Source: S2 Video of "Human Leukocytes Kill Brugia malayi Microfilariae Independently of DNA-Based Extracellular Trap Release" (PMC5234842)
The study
The authors co-culture white blood cells from healthy US donors with microfilariae (Mf, larval worms) of the parasite Brugia malayi, taken from infected gerbils. They test whether neutrophils (PMNs) release extracellular DNA traps, and whether the cells attach to the worms and affect their survival.

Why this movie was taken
It belongs to the live-imaging assay of extracellular DNA. Human PMNs and live Mf are filmed together with SYTOX Orange (orange), a dye that cannot cross intact membranes and labels exposed DNA. Panels by their look and labels: left, overlay; middle, SYTOX Orange; right, transmitted light ("TD"). The caption gives a different panel order. Confocal images every 30 min for 7 h at 37°C; the methods put the first image 1 h after set-up, so it is unsure whether 7 h counts from set-up. The file has more frames than such time points. Serum is not stated for this movie; the matching figure wells had none. No clock or scale bar.

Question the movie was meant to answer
Does the SYTOX Orange signal change over time when PMNs are kept with Mf, and if so where and in what form?

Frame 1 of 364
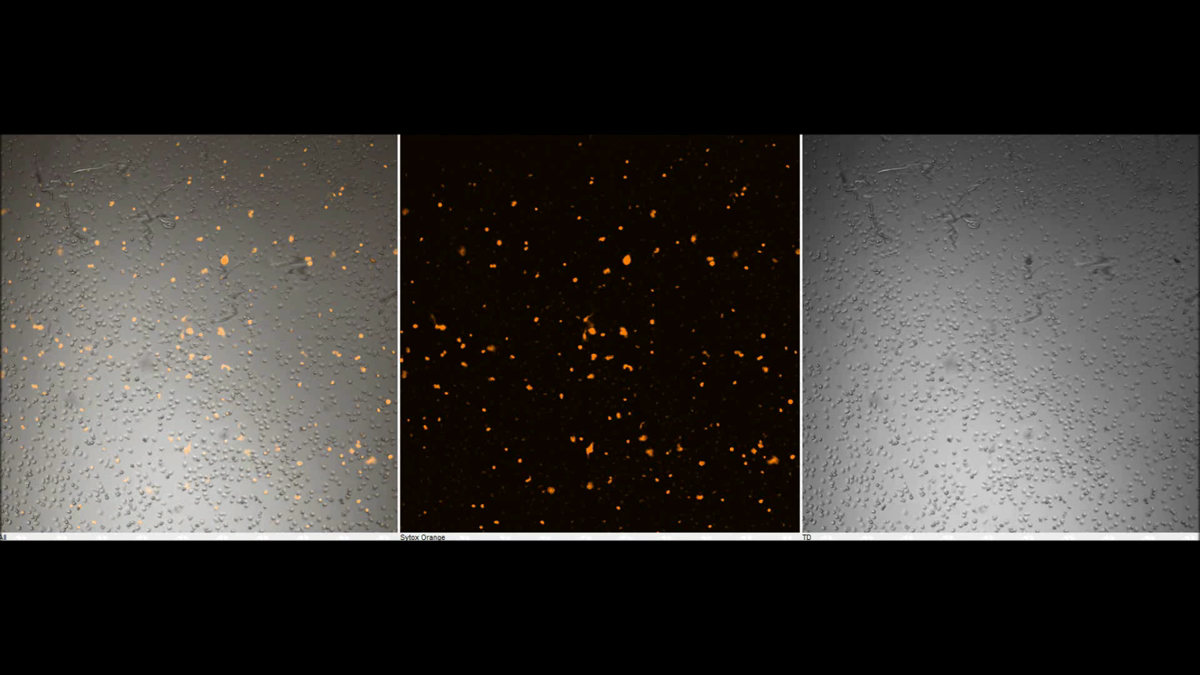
Human neutrophils share this well with live *Brugia malayi* microfilariae, larval worms far too large for one neutrophil to engulf. Against such targets neutrophils can attach in groups, release granule contents and oxidants, or cast out extracellular traps. In trap release, known from other work, chromatin decondenses, often with the help of elastase and PAD4-driven histone citrullination, and spills out carrying granule proteins once the membrane ruptures. SYTOX Orange enters only cells whose membrane has failed and also binds DNA already outside, so the experiment asks whether exposed DNA increases, where, and whether it spreads into trap-like material.

At this first time point, probably about an hour into co-culture, most neutrophils still keep their DNA sealed in: transmitted light shows a dense field of small round cells, and only a minority carry SYTOX signal. Most labelled cells are compact, cell-sized spots, which fits dead or leaky cells, or nuclei at an early stage of trap release; the dye alone cannot separate these. A few have short tails or irregular smears, possibly chromatin already spilling out, perhaps drawn out by worm movement. The slender, bent worms lie among the cells without continuous labelling along their bodies, so no extensive DNA coat is evident yet.

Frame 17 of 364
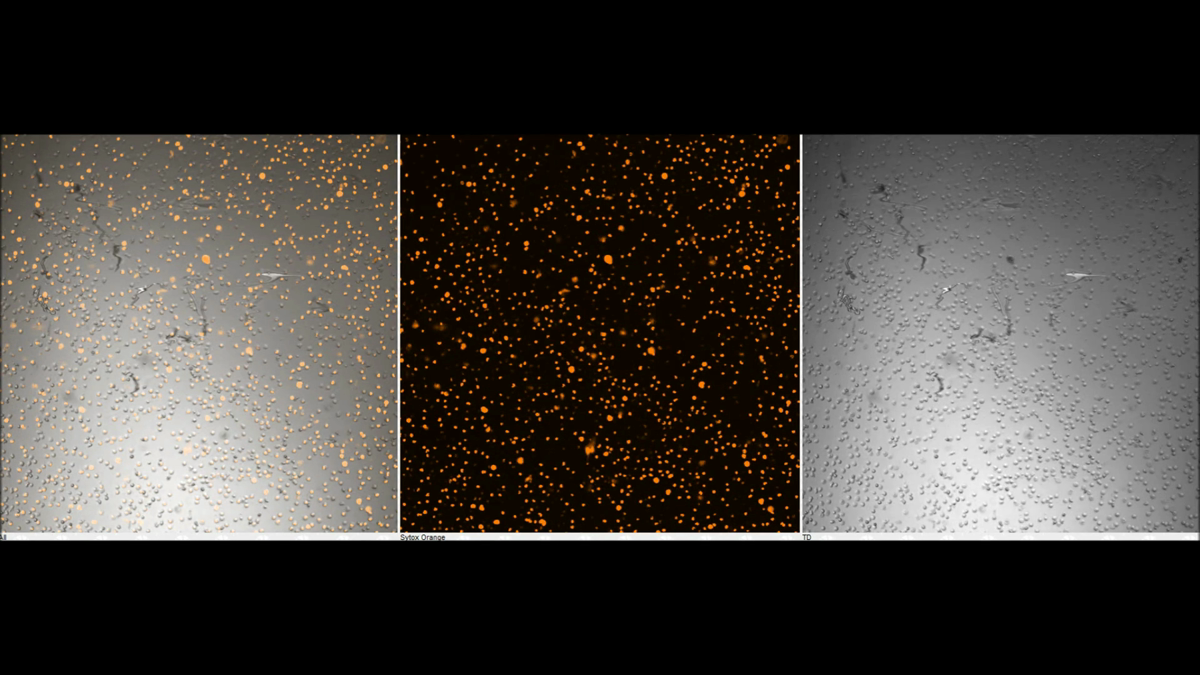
Neutrophils across the well are losing their membrane barrier, so SYTOX now reaches DNA in far more of them. Labelling spreads from about 150 bodies to about 1,000 in two successive steps, while many cell bodies persist. Most new signals are compact and smaller than the cell bodies seen in transmitted light, which fits dye entering nuclei that are still confined, before or without chromatin release. A few larger, rounder signals may be swollen, decondensed nuclei, but there is no broad web yet. Some of the early smears near the worms have faded or gone, perhaps dispersed, moved by the worms or shifted out of focus.

Many cells rearrange early, then largely hold their places as more label, suggesting reduced crawling. The worms keep changing position and posture, so at least some remain motile, without a continuous DNA coat. Because labelled cells also lie far from visible worms, soluble worm products, earlier contact or spontaneous neutrophil death could each contribute; this movie cannot separate them.

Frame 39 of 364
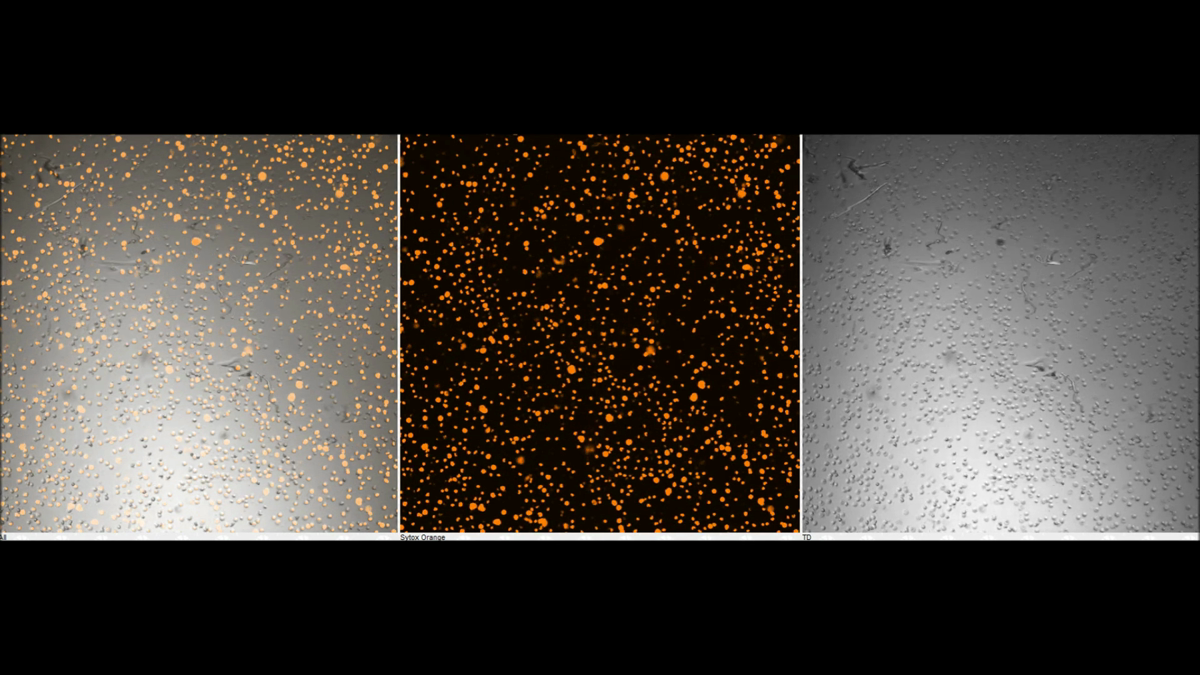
The neutrophils' permeable nuclei keep taking up SYTOX, and a minority begin to swell, while far fewer additional cells become permeable (about 60, against more than 500 in the previous interval). Many signals already present keep their positions and brighten toward saturation over two successive steps, which by itself makes compact spots look wider. Only about one round labelled body in ten is now a broad disc; in these the chromatin is probably loosening and filling more of the cell.

The order matters. In lytic trap release driven by PMA, a chemical activator, chromatin first expands to fill the cell and the membrane ruptures afterwards [PMC6138659]. Here the dye enters while most DNA is still compact, so membrane failure with later necrotic swelling fits at least as well as classical trap release.

Most DNA still stays beside its cell of origin, with no web joining neighbours. One diffuse, irregular patch that had persisted weakens, perhaps because loose DNA disperses, is degraded or leaves focus. The labelled cells barely move, whereas worms appear in new places and postures, so at least some stay motile and free of a continuous DNA coat.

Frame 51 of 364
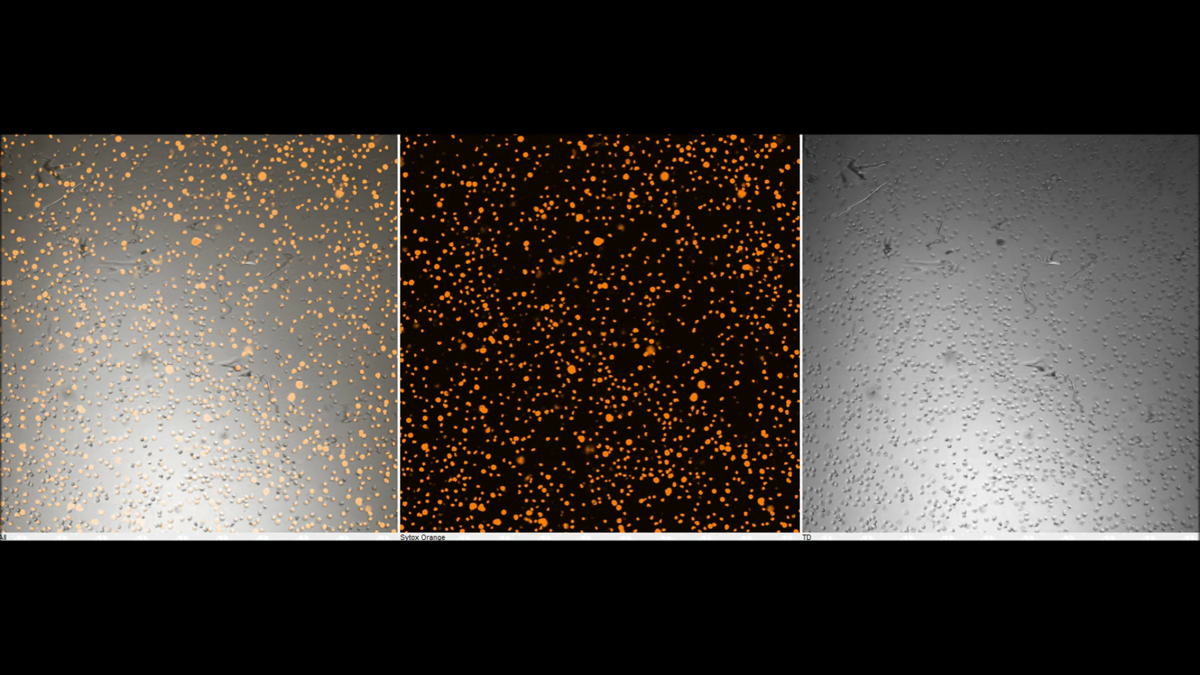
The neutrophils and worms show no resolvable change here: the same cells carry SYTOX signal at the same sizes, the few diffuse patches of DNA keep their outlines, and no new cell becomes permeable. The worms, which shifted between earlier images, also hold exactly the same postures. Because motile worms are unlikely to freeze together with every cell, this stretch is probably one time point repeated over many video frames, so it does not show that swelling has paused or that the worms have stopped moving.

What it does hold steady is the state reached so far. Many neutrophils have lost their membrane barrier, and their DNA sits mostly in compact bodies smaller than the cell of origin, a minority of them enlarged into discs, with only a few blurred patches that could be loose chromatin or out-of-focus material. Neither a connecting web nor a continuous DNA coat on the worms is visible.

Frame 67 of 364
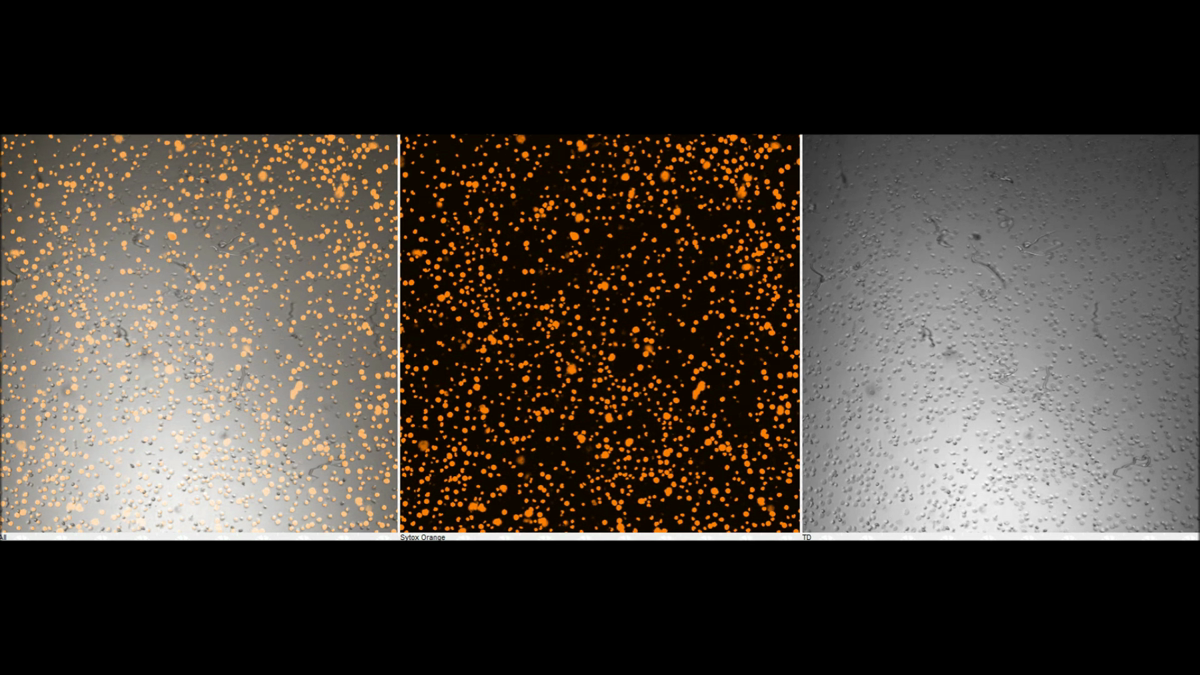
More neutrophils now change from compact, labelled nuclei into swollen bodies, in two further steps separated by an unchanged stretch, which supports the earlier reading that each time point is held over many video frames. Broad discs rise from about a tenth to about a fifth of the round labelled bodies. Each cell swells at its own time. In transmitted light the swelling cells lose their refractile edges and become paler, so the widening is not only brighter signal. Only about 20 more bodies become labelled, and some close neighbours now touch or fuse.

Chromatin decondensing after the membrane has failed would look like this, and so would osmotic swelling of a necrotic cell. Because dye entry comes first, the sequence is not that of classical lytic trap release, but it does not rule out another form. The merged signals are probably adjacent swollen bodies, since no strands bridge the gaps between cells.

The worms change place and posture at both steps among nearly stationary cells. Some have jagged, broken outlines, probably because they thrashed while the image was being scanned. No continuous DNA coat follows them, so the exposed DNA has not visibly immobilised these worms.

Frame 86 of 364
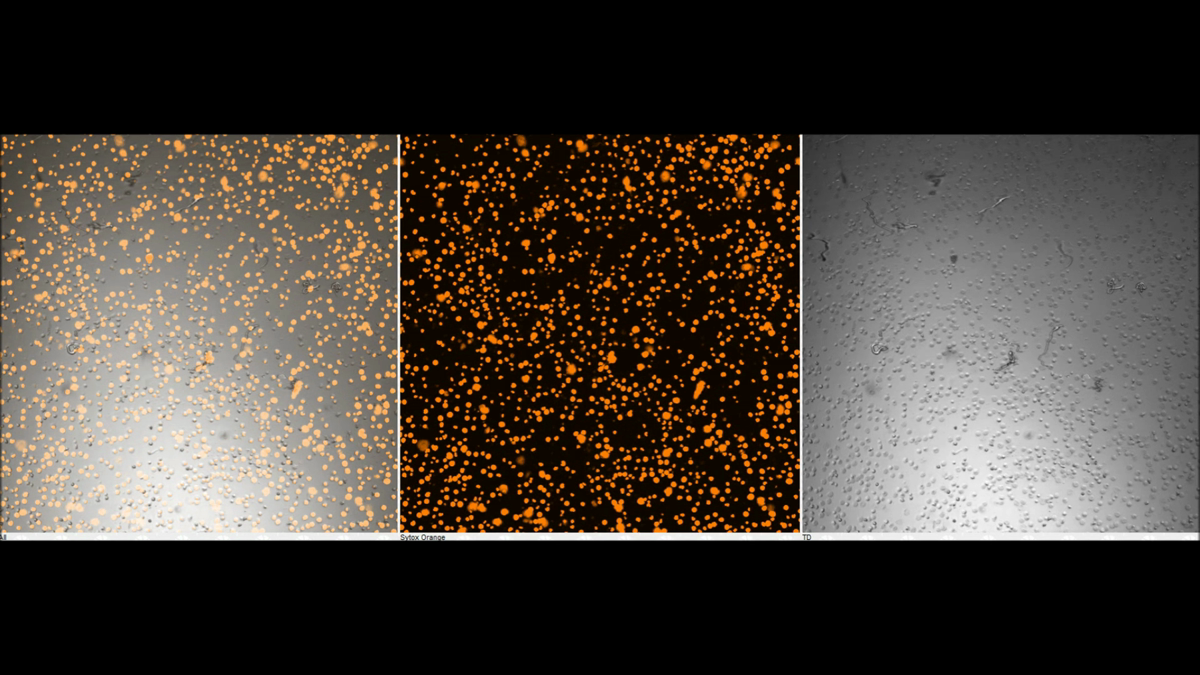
Swelling of the neutrophils' DNA spreads quickly in this one step, even though hardly any further cells become permeable. Broad discs rise from about a fifth to nearly a third of the round labelled bodies, while the cells keep their places. In transmitted light many of them now look like pale, flat discs rather than refractile beads. Dye entry has therefore nearly stopped, but swelling of already permeable cells has not.

The worms also begin to disturb larger clumps. A few large labelled clumps shift, vanish or change outline. One moves with a dark body that has stayed compact since the start, so it is probably a dense clump of cells nudged along rather than a worm, and another grows where a worm now lies. An elongated labelled mass becomes smoother in outline, with a dark worm-like body now over it. Neutrophils or their released DNA may therefore be sticking to some worms and being dragged along, although worms could simply push loose clumps or pass over them. Any DNA contact is local, not a continuous coat, and the worms still change place and posture.

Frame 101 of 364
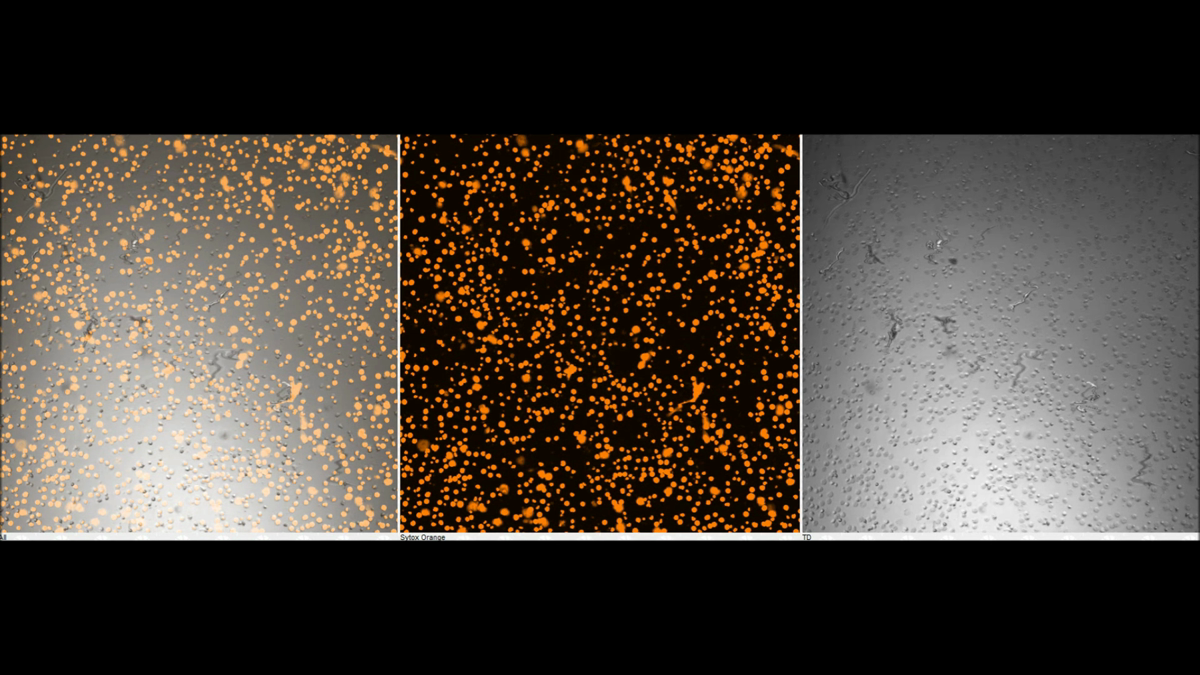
Some of the neutrophils' exposed DNA is now drawn out into a strand, the clearest extended form so far. In a single step, the elongated mass noted earlier takes on a forked shape with a thin tail many cell diameters long, and a worm lies alongside that tail. Compact, still-confined nuclei would be unlikely to stretch this way, so the mass probably contains loose, cohesive chromatin that the moving worm has pulled out. The strand could also be DNA stuck along part of the worm's surface.

A second large clump has shifted next to another worm, beside a patch now largely empty of labelled cells. This strengthens the idea that worms drag or push DNA-containing aggregates. Elsewhere, isolated SYTOX-positive cells stay put but keep swelling, so that about two in five round bodies are now broad discs. Two processes therefore run together: swelling of single permeable cells all over the well, and local stretching of DNA where worms move. New dye entry contributes little to either. The worms still take new positions, without a continuous DNA coat. Whether the strand is a true trap would need histone or elastase staining.

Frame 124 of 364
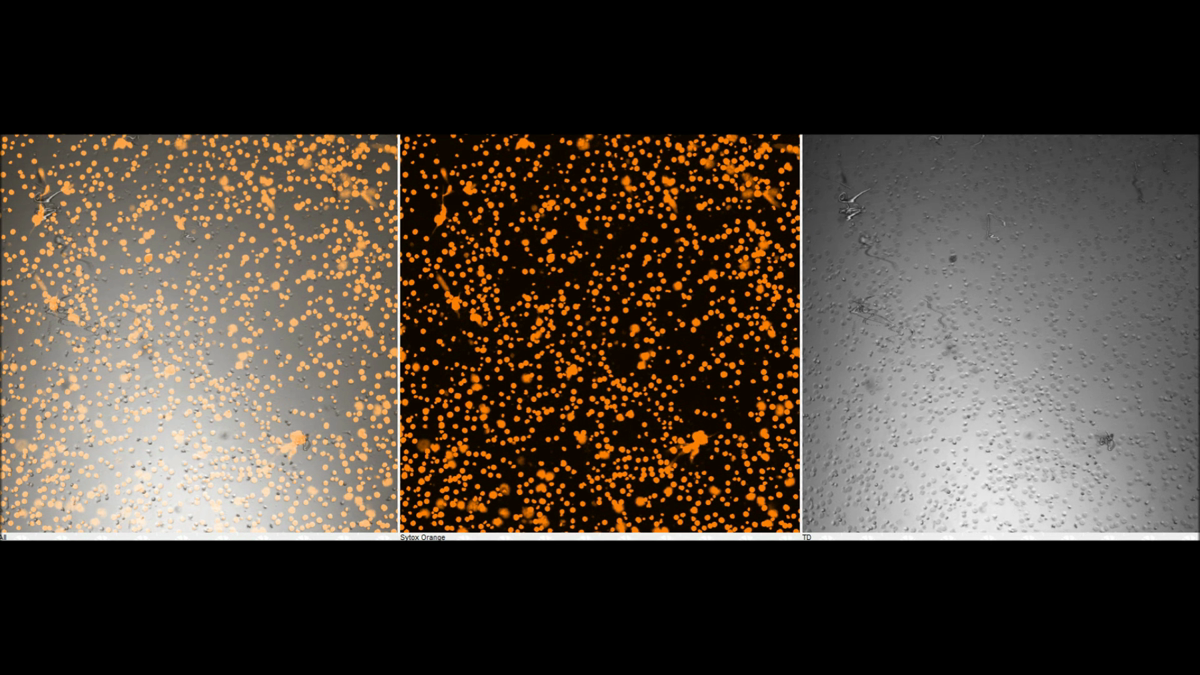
The worms are probably gathering and reshaping the neutrophils' released DNA. In the first of two steps, the forked mass becomes a larger, many-armed body that seems to join a labelled clump beside it. In the second, it shifts and contracts into a dense clump with fine wisps trailing past neighbouring cells, over a dark, tangled body that is probably one or more curled worms. Stretching, merging and bunching fit sticky, cohesive chromatin better than separate dead cells, and strengthen the idea that it clings to worms.

This is no longer a single site: elongated labelled strands now lie beside worms in two other places, suggesting that DNA is being drawn out or is lining parts of their bodies. Most isolated SYTOX-positive cells stay put but go on swelling, and about half of the round bodies are now broad discs; little of the change comes from new dye entry. The worms still change place and posture between steps, so attachment has not visibly stopped them overall. Whether the strands carry trap proteins remains untested here.

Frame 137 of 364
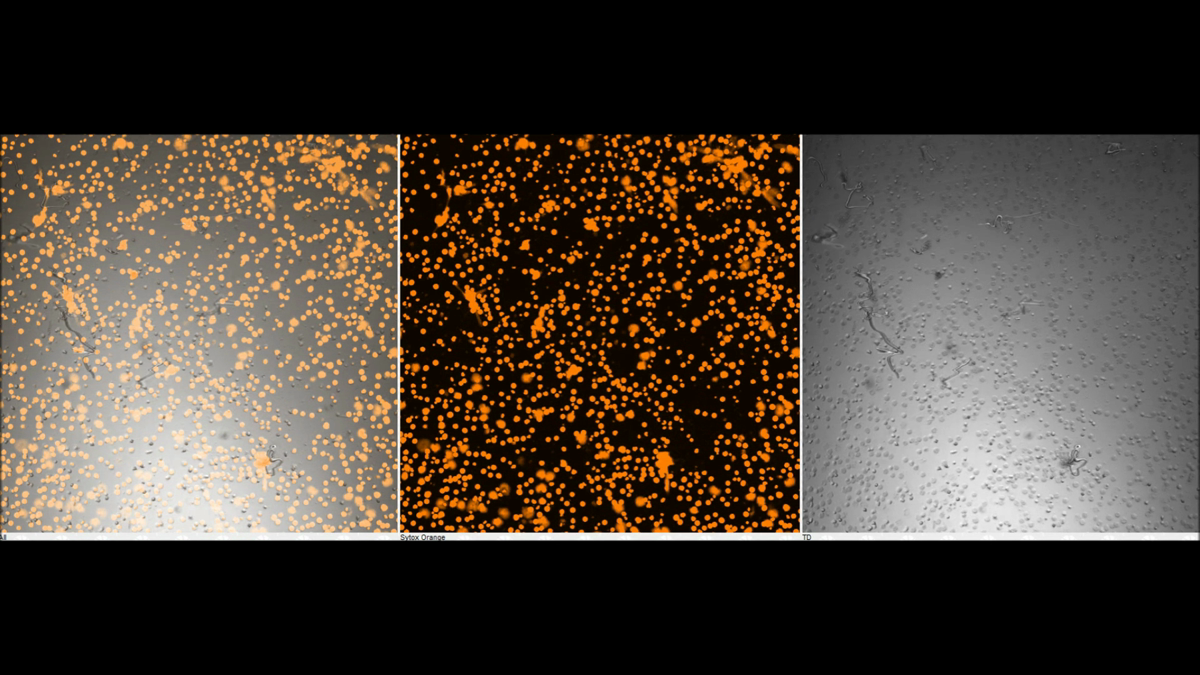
The worm-bound DNA clump now travels with its worm, the best evidence so far that neutrophil chromatin sticks to the parasite. In a single step, the dense SYTOX-labelled mass and the dark, tangled worm body beneath it shift together by several cell diameters, while surrounding isolated cells keep their places. The mass also loses its trailing wisps, which were probably drawn in, torn off or moved out of focus. The projecting worm loops have changed posture, so DNA attachment has not stopped this worm from moving.

Near the opposite side, the earlier labelled strand is replaced by a broader, irregular mass along one part of an extended worm, leaving much of its length unlabelled. A third labelled cluster, nearer the centre, joins into a more continuous elongated body. Worm movement bunching sticky DNA and dead cells together would explain both; few new cells have become permeable. Adhesion is therefore patchy, and SYTOX alone cannot tell true traps from cohesive necrotic chromatin.

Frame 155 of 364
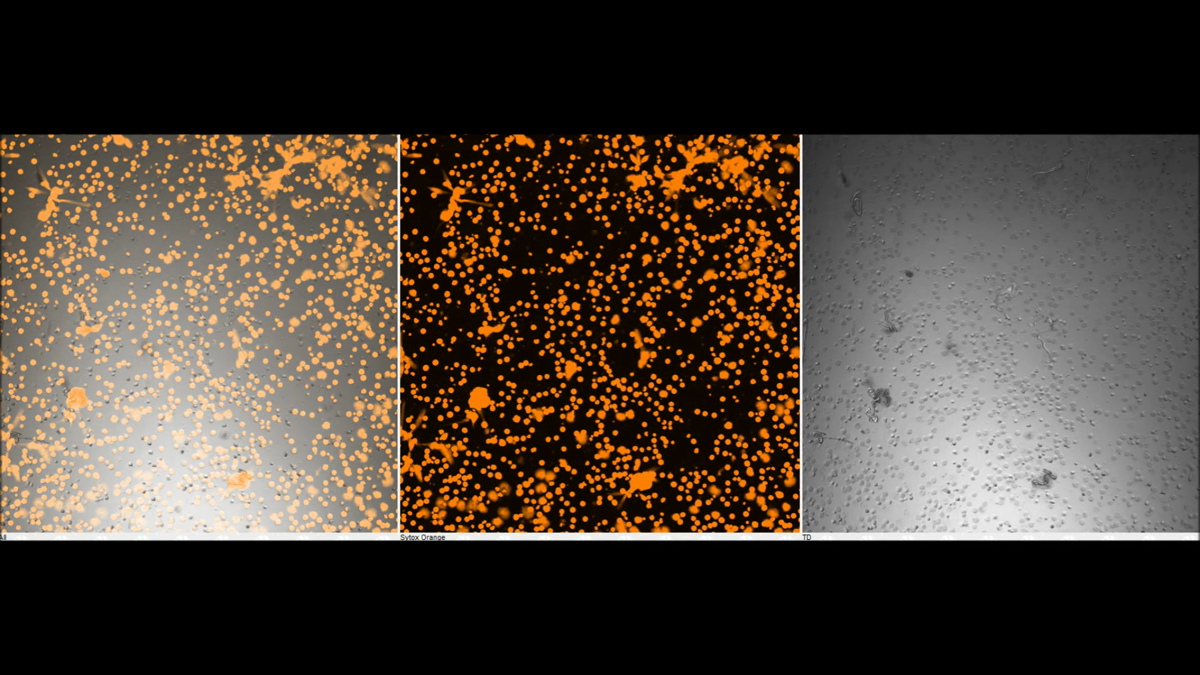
The worms are gathering neutrophil DNA into fewer, larger aggregates, now at several sites, and most of these overlie a worm or a dark, tangled body. In the first of two steps, the travelling clump gains a straight labelled tail along a projecting worm, so DNA probably lines or trails from that worm. On the opposite side, the long extended worm is no longer seen, and two compact clumps lie over dark bodies.

In the second step, the tail disappears as its clump shifts. The more central of those two clumps also vanishes, and a large rounded one with fine trailing strands appears over a coiled body roughly sixteen cell diameters away; a worm may have carried it there, but the gap between images hides the path. Toward the upper edge, labelled material forms a broad branched mass and a separate body with straight, radiating strands, as expected of cohesive chromatin under tension.

Most isolated SYTOX-positive cells hold their places and swell only a little further, so redistribution now dominates over new dye entry and swelling. Worms keep moving, though more now look curled within clumps, perhaps entangled.

